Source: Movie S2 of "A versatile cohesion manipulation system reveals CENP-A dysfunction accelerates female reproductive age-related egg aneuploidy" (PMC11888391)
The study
The authors engineered knockin mice in which the endogenous meiosis-specific cohesin subunit REC8 carries a C-terminal FKBP12(F36V)-mClover3 tag, so that REC8 can be watched in live oocytes and degraded on demand. They use this to study chromosome cohesion and egg aneuploidy linked to female reproductive ageing.

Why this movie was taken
It is part of the basic description of the tagged mouse, with no degradation treatment mentioned. It shows one live REC8-FKBP12(F36V)-mClover3 oocyte, matured in vitro, filmed during meiosis I chromosome segregation. Green is REC8 (mClover3 fluorescence); grey is chromosomes (SiR-5-Hoechst, a DNA dye). Single merged panel, confocal microscopy, one frame every 3 min; the printed clock runs from 0 to 48 min. Scale bar 5 µm. Z-sections were 1.5 µm apart; the paper does not say whether the frames are projections or single sections.

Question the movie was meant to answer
Where is REC8 on the chromosomes during meiosis I, and does its amount or location change over time?

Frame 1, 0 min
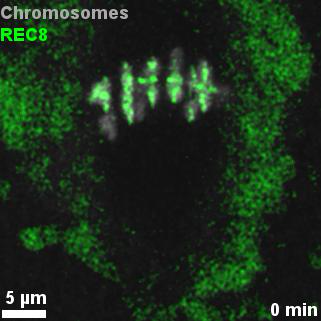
This mouse oocyte is in meiosis I, when homologous chromosomes, still joined in pairs as bivalents, must be parted while sister chromatids stay together. REC8 is the meiotic subunit of the cohesin ring that holds sisters together. From other work, arm cohesion beyond crossovers also locks homologs to each other; at anaphase I separase cleaves arm REC8, while shugoshin-PP2A protects the pericentromeric pool until meiosis II. Mouse oocytes load this cohesin before birth and barely renew it, which makes its loss with age so damaging. Here mClover3 on endogenous REC8 reports where cohesin sits and how much remains.

The oocyte now appears to be in metaphase I or just before anaphase: bivalents lie side by side, stretched along the presumed spindle axis, with no separated chromosome sets. REC8 runs as narrow, beaded lines inside the wider chromatin, and some bivalents carry a crossbar, as expected of sister axes meeting near a crossover. Arm cohesin is therefore still in place. Chromatin with little REC8 is probably partly out of focus. Fewer than the 20 expected bivalents are visible, suggesting a limited slice. The surrounding cytoplasmic signal, absent from the presumed spindle region, could be unbound REC8 or autofluorescence from mitochondria, which commonly surround the spindle.

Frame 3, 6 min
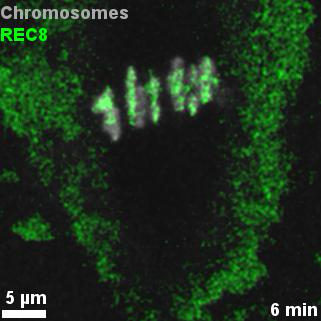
The oocyte is still holding its homologs together in metaphase I. The bivalents keep their places side by side with small shifts, and no gap opens across the row. REC8 still runs along their length with no clear dimming, so there is no sign that separase has begun clearing arm cohesin. From other work, securin and cyclin B1-CDK1 restrain separase until APC/C destroys them; meanwhile, intact arm cohesin lets bivalents resist the spindle's pull.

The REC8 crossbars change: one bivalent loses its bar by 3 min, and those on its neighbours are clearest at 3 min and fainter at 6 min. Since the long axes stay labelled and homologs stay together, bivalents are probably turning or moving through focus rather than losing cohesin at crossovers.

The cytoplasmic signal shifts but keeps distinct clumps and gaps. Freely diffusing REC8 should even out within minutes, so this favours autofluorescent organelles such as mitochondria, though organelle-bound tagged protein remains possible.

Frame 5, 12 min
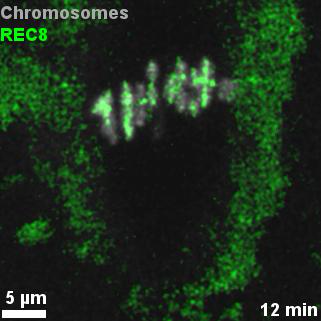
The oocyte still holds its homologs together in metaphase I, but the bivalents are being moved along the spindle axis. One strongly labelled bivalent shifts toward one pole by about 1.5 µm, mostly by 9 min, while chromatin beside it appears nearer the opposite pole at 12 min. The shifted bivalent moves with its REC8 line unbroken and comes out no longer than before, so its homologs are not separating. Uneven pulling and pushing by microtubules on the two kinetochore pairs probably drives this, although drift through focus could mimic part of the neighbour's shift.

REC8 looks patchier on some central bivalents, yet stays strong on others, including a sharp crossbar at 12 min. Separase activation should strip arm cohesin from all bivalents at about the same time, so changing orientation or focus explains this better. The crossbar's return supports the earlier reading that its fading was not cohesin loss. Chromatin newly visible at the plate's edge carries almost no REC8 signal, probably because it is only partly in focus.

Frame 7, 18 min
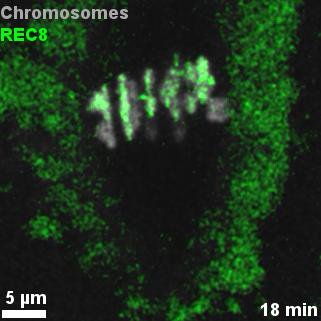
The oocyte remains in metaphase I, with bivalents held under tension across the spindle rather than split. The strongly labelled bivalent that had moved poleward shifts back the other way by 15 min, then by 18 min spans about 7.5 µm instead of 6.5. Its REC8 line runs unbroken from end to end, so arm cohesin still links its homologs. The extra length probably reflects stronger opposing pull on its kinetochores, though a bivalent tilting into the focal plane would look the same.

REC8 dims on a central bivalent at 15 min and is bright again by 18 min, crossbar included. Cleaved cohesin would not recover this way, which again points to turning or focus.

The chromatin at the plate's edge is now brighter and shifted about 2 µm along the spindle, yet still lacks REC8. Poor focus alone is therefore a less comfortable explanation; perhaps the optical section catches the wide chromatin but misses the narrow cohesin axis inside it. Separase-driven loss is unlikely while neighbours keep full lines.

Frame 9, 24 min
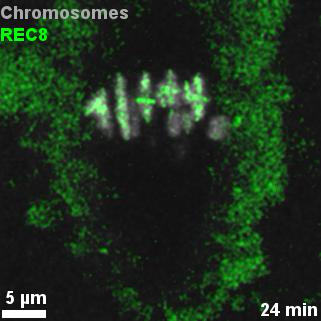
The oocyte is still in metaphase I, now with its bivalents better aligned across the spindle. At one end of the row, a REC8-rich bivalent and the REC8-poor chromatin beside it move nearly 2 µm toward the same pole. The long bivalent nearer the other end instead makes a brief excursion: at 21 min it lies about 1 µm nearer one pole and spans about 8.5 µm, then by 24 min returns close to its 18 min place and to about 7.6 µm. Such stretch and recoil fits fluctuating pull on linked homologs, though tilting or an overlapping neighbour could add length. The bivalents' long axes barely turn as the row levels, so kinetochore-driven alignment explains this better than rotation of the whole spindle, though changing focus could contribute.

REC8 also shows the linkage clearly: a central bivalent's crossbar grows from a one-sided stub into a sharp bar across its middle, probably as it turns into the focal plane. In cross-shaped bivalents, such side arms lie beyond the crossover, where arm cohesin holds homologs together. The long bivalent looks paler, but its line is unbroken; focus or bleaching could explain that. Chromatin with faint REC8 appears below another central bivalent, more likely entering focus than splitting off, since no other pair separates.

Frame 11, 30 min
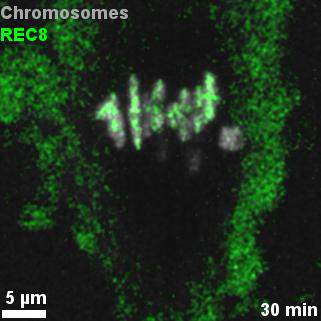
The oocyte is still in metaphase I, and its homologs remain linked while their kinetochores pull against that link. The long bivalent shortens slightly to about 7 µm at 27 min, then stretches to about 8.5 µm and narrows by 30 min, fitting a fluctuating but at times stronger tension, though tilt into focus could contribute. Its REC8 line stays continuous and regains brightness, so its earlier paling was probably focus rather than bleaching or cleavage.

The sharp crossbar on the central bivalent breaks up by 27 min while its long axis stays labelled, as expected if the bivalent turned. The REC8-poor chromatin at the plate's edge briefly reveals thin REC8 lines at 27 min, then loses them: it does carry cohesin, which the optical section evidently often misses. Likewise, the chromatin below another central bivalent now joins a REC8-lined network, arguing against a split homolog.

The plate shifts sideways by 1-1.4 µm; nearby cytoplasm moves the same way but less, so spindle movement and whole-oocyte drift may both contribute. Faint chromatin closer to one pole is probably out-of-focus bivalents, since no matching set appears opposite.

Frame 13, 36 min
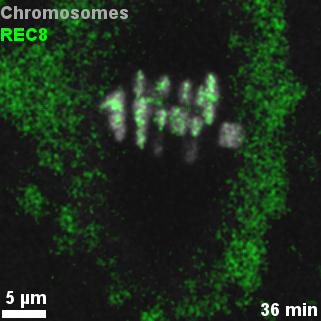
The oocyte may be reaching the start of anaphase I: its bivalents begin to lose REC8 together, and links between some homologs appear to weaken near the middle of the row. At 33 min REC8 on the central bivalents breaks into separate spots, but its total is still at the level held since the start. By 36 min REC8 has dropped by roughly a quarter to a third, falling by about 20-30% on each of the clearest bivalents, the long one and those near the row's end included, while their DNA signal hardly changes. A decline shared across the row is harder to blame on turning or focus, and a sudden step after half an hour of steady signal does not look like bleaching. Separase has therefore probably started cutting arm cohesin, though a single frame is thin evidence and the surrounding cytoplasm also dims slightly.

Two central bivalents now show gaps of roughly 1-1.5 µm between their pole-facing pieces. If arm cohesin beyond the crossovers is being cut, the arms could recoil toward their kinetochores. The link is not clearly broken: faint chromatin and some REC8 still lie within the gaps, the outer ends barely move poleward, and turning bivalents have caused similar breaks before. The long bivalent remains joined at about 8.7 µm, with REC8 thinned along its poleward third. Coordinated poleward movement would settle whether homologs have been released.

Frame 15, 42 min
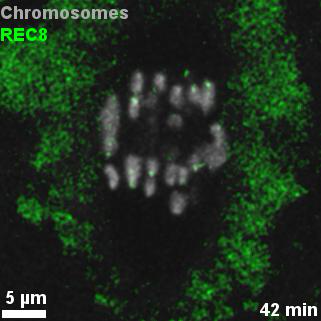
Arm cohesin is now lost in step across the bivalents, and the homologs come apart only afterwards: anaphase I begins between 39 and 42 min. At 39 min the row is still joined and the gaps between central homologs have not widened, yet chromosomal REC8 is already less than half its 33 min level while DNA brightness is almost unchanged. Focus cannot readily explain that, and bleaching is unlikely because the signal had been steady for half an hour; separase cleavage is the likely cause. Homologs evidently stay linked until much of their arm cohesin has gone. By 42 min about a tenth of the REC8 signal remains, nearly all arm signal is lost, and most chromosomes form two sets roughly 10 µm apart.

Small REC8 spots remain, most at the pole-facing ends of chromosomes. Mouse centromeres lie at chromosome ends and lead toward the poles, so these spots are probably pericentromeric cohesin protected by shugoshin-PP2A, keeping sisters paired for meiosis II. Chromosomes without spots may have theirs out of focus.

REC8-poor chromatin still lies between the sets, including a 7 µm stretch at one edge. The bivalent at that edge kept more of its REC8 at 39 min than the others, so it may simply be later to release; overlapping chromosomes remain possible.

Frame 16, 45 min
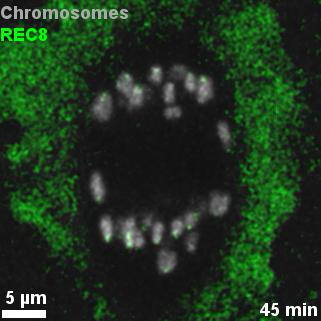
The oocyte is now driving its two homolog sets apart in full anaphase I. The distance between them grows from about 10 to 16 µm in 3 min, roughly 2 µm/min on average. Nearly all of this shows as displacement of one set, which could reflect drift of the whole spindle as much as unequal pulling. Chromosome-to-pole shortening and spindle elongation could both contribute, but the poles are unlabelled.

The chromatin still bridging the edges of the plate has also parted, its pieces now about 8-9 µm apart. It was therefore probably late-separating homologs, not a permanent failure of release. These outer chromosomes still trail their sets, while the space between sets is clear of chromatin in this slice.

REC8 does not return along the arms. Small spots persist at the pole-facing tips of several chromosomes, now more plainly in the set that moved, which strengthens the case for protected pericentromeric cohesin keeping sister chromatids together.

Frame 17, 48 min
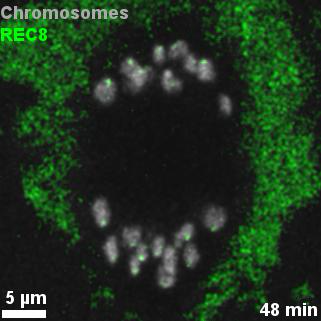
The oocyte is completing the separation of its homologs in later anaphase I, with the two sets now about 19-20 µm apart. That is roughly 4 µm more in 3 min, slower than the previous interval. Both sets now move away from the middle by similar distances, so the one-sided movement noted at 45 min probably included movement of the whole spindle; in other mouse oocytes the spindle migrates again after anaphase onset [PMC6168559]. Two trailing outer chromosomes, one in each set, move about 3 µm against a set average near 2, so the late-separating homologs are catching up rather than lagging further behind.

REC8 stays absent from the arms but persists as small spots on many chromosomes in both sets, mostly at their pole-facing tips. The spots keep that position as the chromosomes travel, and the total REC8 on the chromosomes has not fallen further since 42 min. Loss has therefore stopped at a small remnant, as expected for shugoshin-PP2A-protected pericentromeric cohesin that will hold sisters until meiosis II. Across the movie, REC8 thus changes from full-length axes to probable pericentromeric remnants, with more than half of it lost before the homologs visibly parted. Polar body formation is not visible here.

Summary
REC8 cohesin holds sister chromatids together, and arm cohesin beyond crossovers also locks homologs into bivalents that resist the spindle's pull. From other work, separase cleaves arm REC8 at anaphase I, while shugoshin-PP2A protects the pericentromeric pool.

From 0 to 33 min, this oocyte stays in metaphase I. REC8 lines the bivalents as they shift along the spindle and become better aligned; crossbars come and go, probably as bivalents turn or change focus, and total chromosomal REC8 stays roughly level. One bivalent varies between about 6 and 7 µm at first, touches 8.5 µm at 21 min, and spans 8.5-8.7 µm from 30 to 36 min without splitting, consistent with fluctuating and rising tension.

REC8 then falls across the bivalents, by about 30% at 36 min and nearly 60% at 39 min, while the row is still joined. Between 39 and 42 min the loss reaches about 90% and most homologs part into sets about 10 µm apart. The late-separating outer pairs have split by 45 min. The sets are about 16 µm apart at 45 min and 19-20 µm at 48 min, with small REC8 spots remaining, mostly at pole-facing tips.

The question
The movie answers the question clearly. REC8 runs along bivalent axes, including the arms, through metaphase I. Its amount holds until 33 min, falls over about 9 min, and is near its floor by 42 min; more than half is gone before homologs visibly part. About a tenth remains and does not fall further to 48 min, as small spots on most chromosomes, nearly all on the pole-facing side by 45 and 48 min. Because mouse centromeres are near chromosome ends, these are probably pericentromeric cohesin, but no centromere or shugoshin marker confirms this.

Steady REC8 for half an hour, then a decline on several bivalents with unchanged DNA signal, argues against bleaching and focus. Separase activity is inferred. The fractions are relative values from a displayed slice, so the true surviving amount and per-chromosome amounts remain uncertain.

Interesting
REC8 declines for at least 3, probably 6, minutes before homologs part, so separation may require a threshold of loss. I am fairly confident of the order, less of the threshold. In other mouse oocytes separase sensor cleavage is confined to the last 30 min before polar body extrusion [PMC12017502], which fits a short burst. A separase sensor, faster volumetric imaging and cleavage-resistant REC8 would test it.

Outer chromosomes separate late: chromatin still spans the plate's edges at 42 min, then parts by 45 min. At one edge the bivalent also kept more REC8 at 39 min, so slower cohesin loss may contribute; DNA entanglement or overlap are alternatives. A wild-type oocyte from the same study also shows a trailing outer chromosome early in anaphase I, so the tag need not be the cause. Full-volume tracking with centromere labels, plus topoisomerase II inhibition, would help separate these.

The cytoplasmic signal forms clumps excluded from the presumed spindle and persists when arm REC8 is lost. In a fixed oocyte of the same study, antibody against the tag shows no such shell around the spindle, which favours autofluorescence, probably from mitochondria, over a tagged REC8 pool; confidence is moderate, since fixation and staining differ. Untagged oocytes under identical imaging, a mitochondrial dye and degradation of REC8 through its FKBP12(F36V) tag would distinguish them.

